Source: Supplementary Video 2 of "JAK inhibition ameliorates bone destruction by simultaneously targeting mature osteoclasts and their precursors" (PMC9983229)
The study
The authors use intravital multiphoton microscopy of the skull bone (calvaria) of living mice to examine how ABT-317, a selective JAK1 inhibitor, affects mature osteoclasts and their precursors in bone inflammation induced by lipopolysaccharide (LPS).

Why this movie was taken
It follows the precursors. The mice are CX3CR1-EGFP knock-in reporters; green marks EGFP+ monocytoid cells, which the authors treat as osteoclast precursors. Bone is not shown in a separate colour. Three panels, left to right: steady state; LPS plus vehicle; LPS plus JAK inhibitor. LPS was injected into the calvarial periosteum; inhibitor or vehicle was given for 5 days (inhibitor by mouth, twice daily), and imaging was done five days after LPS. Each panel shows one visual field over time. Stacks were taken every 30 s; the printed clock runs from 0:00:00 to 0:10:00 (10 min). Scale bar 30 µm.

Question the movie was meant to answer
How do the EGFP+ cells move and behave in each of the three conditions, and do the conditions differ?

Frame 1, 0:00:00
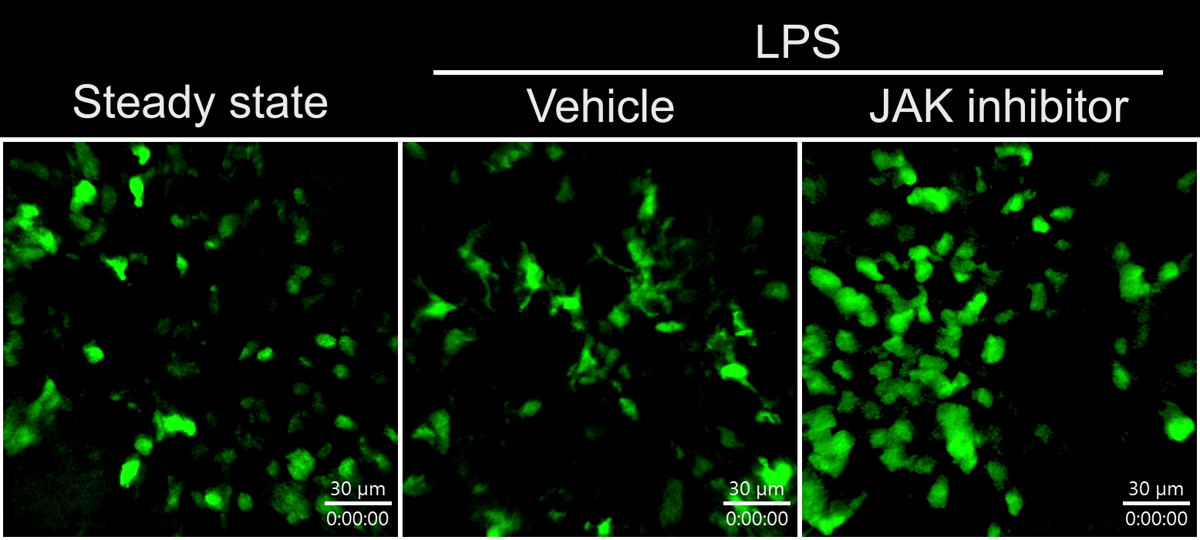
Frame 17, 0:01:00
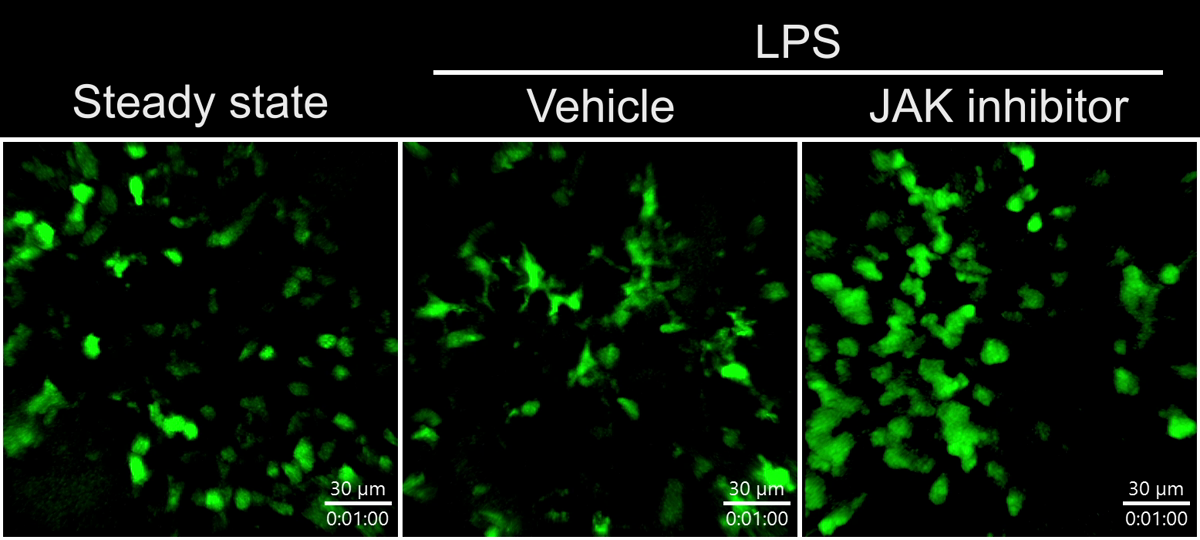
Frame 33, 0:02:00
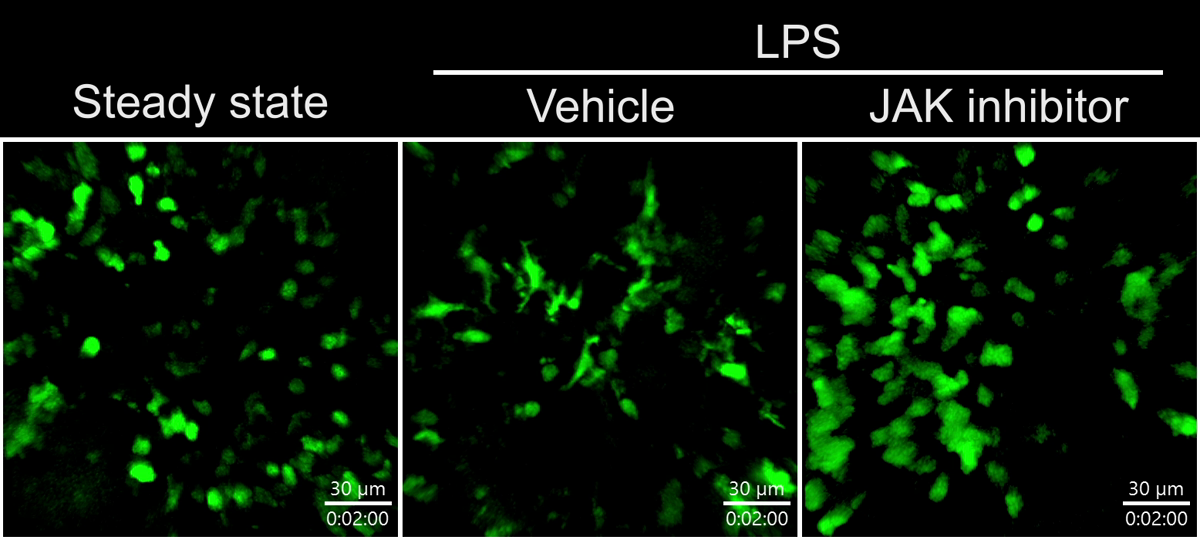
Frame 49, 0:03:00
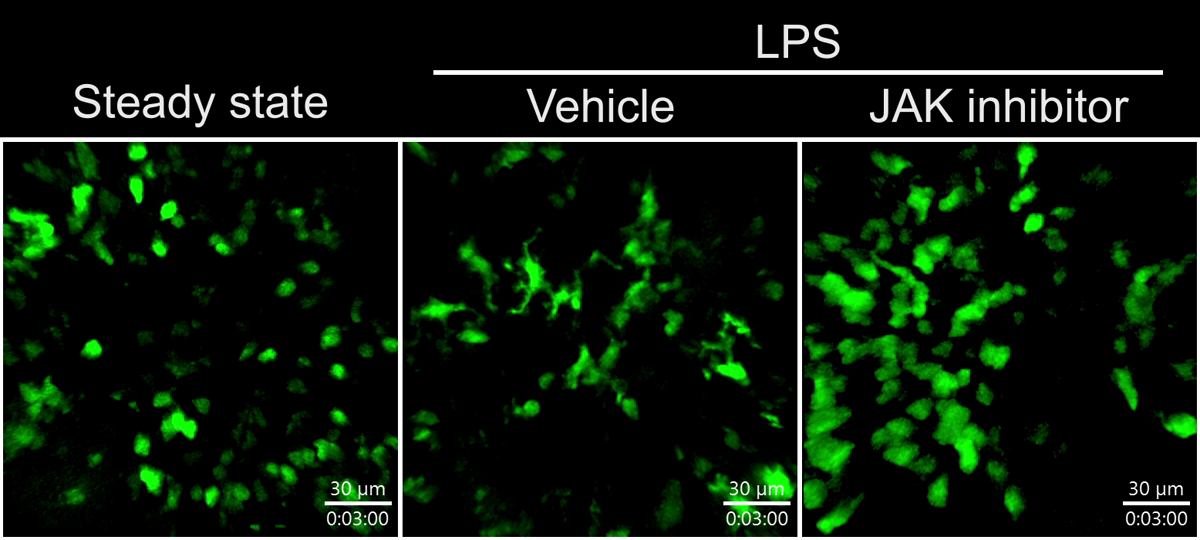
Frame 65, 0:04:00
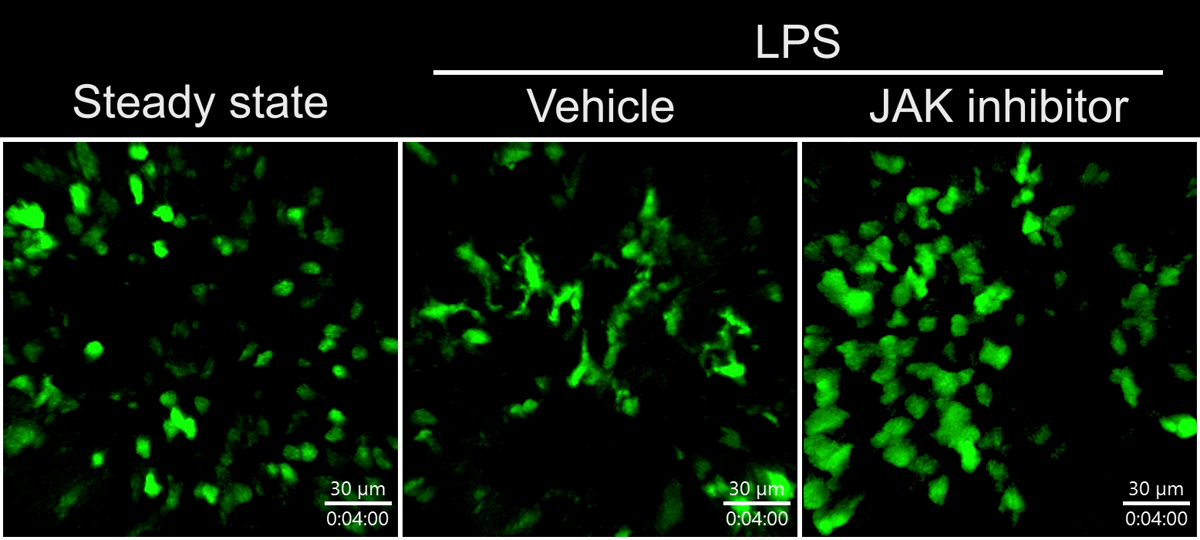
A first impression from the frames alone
Branched anchored cells and compact mobile cells coexist in the same inflamed field. Branched cells extend and withdraw arms around fixed bodies for the whole movie. A few compact neighbours shift about 5 to 9 µm. Both types share the same tissue, so inflammation and drug exposure alone do not set motility. Inference: these may be resident macrophages and recruited monocytes, and pooling all EGFP+ cells as precursors could turn a change in cell mix into an apparent drug effect on motility. They could also be two states of one lineage.

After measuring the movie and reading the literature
Branched and rounded immune cells share inflamed bone
In one inflamed patch of mouse skull, branched immune cells with mostly fixed bodies sit among rounder cells, a few of which creep about 6 µm in ten minutes, but shapes blend into each other and shape did not clearly predict movement, so this clip cannot show that the drug effect is a change in cell mix.

What the claim most needs cannot be tested here: no lineage marker, no bone channel, and only ten minutes (21 time points). The tests that could be run do not support a clean split into anchored and mobile types.

What is seen is simple. In the LPS-vehicle field, two clear branched cells keep their bodies within 1 µm while their arms extend and retract, and 3 of 7 long-tracked compact cells move 5.5-5.9 µm. Drift, bleaching and saturation do not explain this. Low-solidity outlines make up 13 of 31 tracks here, 2 of 35 in steady state and 2 of 50 under the inhibitor. Both panels of Video 3 also mix the shapes.

Shape did not clearly predict movement. Among long tracks, 1 of 11 branched and 3 of 7 compact objects exceeded 4 µm (p=0.29); a better-calibrated template tracker gives 0 of 11 and 1 of 7, and speeds of 0.82 and 0.88 µm/min (p=0.44). A 1.5-fold speed difference would probably have been seen, a modest one could be missed. Some results lean the other way: one of four shape cuts gives lower displacement for branched cells (p=0.03), and branched objects are slower in the CCR1-antagonist panel (p=0.04), though faster in its vehicle panel (p=0.07). Shape is one-humped in the vehicle field but slightly better fitted by two humps in steady state. The central column also rearranges.

The best reading is a range of phagocyte shapes without a sharp behavioural split. Resident macrophages plus recruited monocytes remains possible. I do not equate spread with bone-attached: in Fig. S2B both rounded and irregular cells carry adhesion signal, and irregular cells occur in steady state and JAKi stills too.

The warning about pooling is reasonable: the authors pool all EGFP+ cells and concede that the drug may alter the population. These clips do not settle it. Reweighting for shape moves the vehicle mean by 0.04 µm/min (interval -0.04 to 0.13), 11-27% of the gap. Compact cells alone differ between vehicle and inhibitor with one tracker (p=0.019) but not the other (p=0.94), and not at stricter shape cuts. Each arm is one field, and cells are not mice.

The pairing of fixed, process-waving and round mobile CX3CR1-GFP cells is published for liver. What is left is a small, inconclusive case in skull marrow.

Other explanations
1. Resident macrophages (branched) plus recruited monocytes (compact): about 30%. For: the same pairing in liver; 1/11 vs 3/7 leans that way; CCR1-antagonist panel p=0.04. Against: no markers; 4 of 7 long-tracked compact cells moved 2.1 µm or less; outlines change within tracks. Untested: lineage.
2. Thin-slab sampling, blur and clumping create much of the shape difference: about 15% as main cause, certainly a contributor. For: the time-lapse is a thin slab 6-9 µm below the surface; touching cells merge; larger objects are less solid (rho -0.63). Against: crisp arms on bright bodies; enrichment at four thresholds.
3. Cell mix, rather than a change in each cell, produces the drug effect on speed (a separate claim, can co-exist with the above): about 15%. For: 13/31 vs 2/50 low-solidity tracks and pooled tracking by the authors; with the core tracker compact cells alone do NOT differ (0.55 vs 0.66 µm/min, p=0.94, n=18, 48), but nor do all cells (p=0.53). Against: with the better-calibrated template tracker compact cells differ (0.88 vs 1.21, p=0.019), though p is 0.073 at cut 0.86 and 0.41 at 0.88; shape reweighting moves the vehicle mean by 0.04 µm/min (95% CI -0.04 to 0.13), 11% of the gap (27% with the core tracker). One field per arm, so it is unresolved for the paper's mice.

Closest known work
NEAREST, PMC10945343 (opened, passages): in mouse liver, CX3CR1-GFP cells are split into an 'interacting' type, with extending and retracting processes and no significant soma movement, and an amoeboid 'mobile' type. Same reporter and same split. Differs: liver; mobile cells are fast and in vessels.
PMC4072804 (opened, passages): sessile process-bearing CX3CR1-GFP+ granuloma macrophages beside round motile intravascular monocytes. Same pairing; differs in organ, with Ly6C labelling and transfer.
PMC9161570 (opened, passages): CX3CR1+ osteoclast precursors in arthritis are heterogeneous. Same caveat about pooling; differs in site, no shape-sorted tracking.
PMC6443987 (opened, passages): calvarial precursor motility, no shape classes in the passages read.
PMC9024112: search result only, not opened.
LEFT AS NEW: only a shape-sorted count in an LPS-inflamed skull field, which does not show a clean split.

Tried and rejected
Drift, bleaching and splices as causes: rejected. Whole-outline centroids rejected for body motion: arm remodelling and watershed splits inflate them; they score branched vehicle cells 2.18 vs compact 1.77 µm/min. Core tracker under-reads slow motion; kept for comparison because it disagrees with the template tracker on the compact-only drug comparison (p=0.94 vs 0.019). Four shape cuts, two trackers, bootstrap intervals and a power check run. Spread cells as simply the bone-adherent ones: dropped after enlarging Fig. S2B. Branching as specific to LPS vehicle: narrowed to the fields counted. Ten searches found no marrow paper splitting CX3CR1+ cells by shape and motility; titles and abstracts of open papers only, so this is weak evidence of absence.

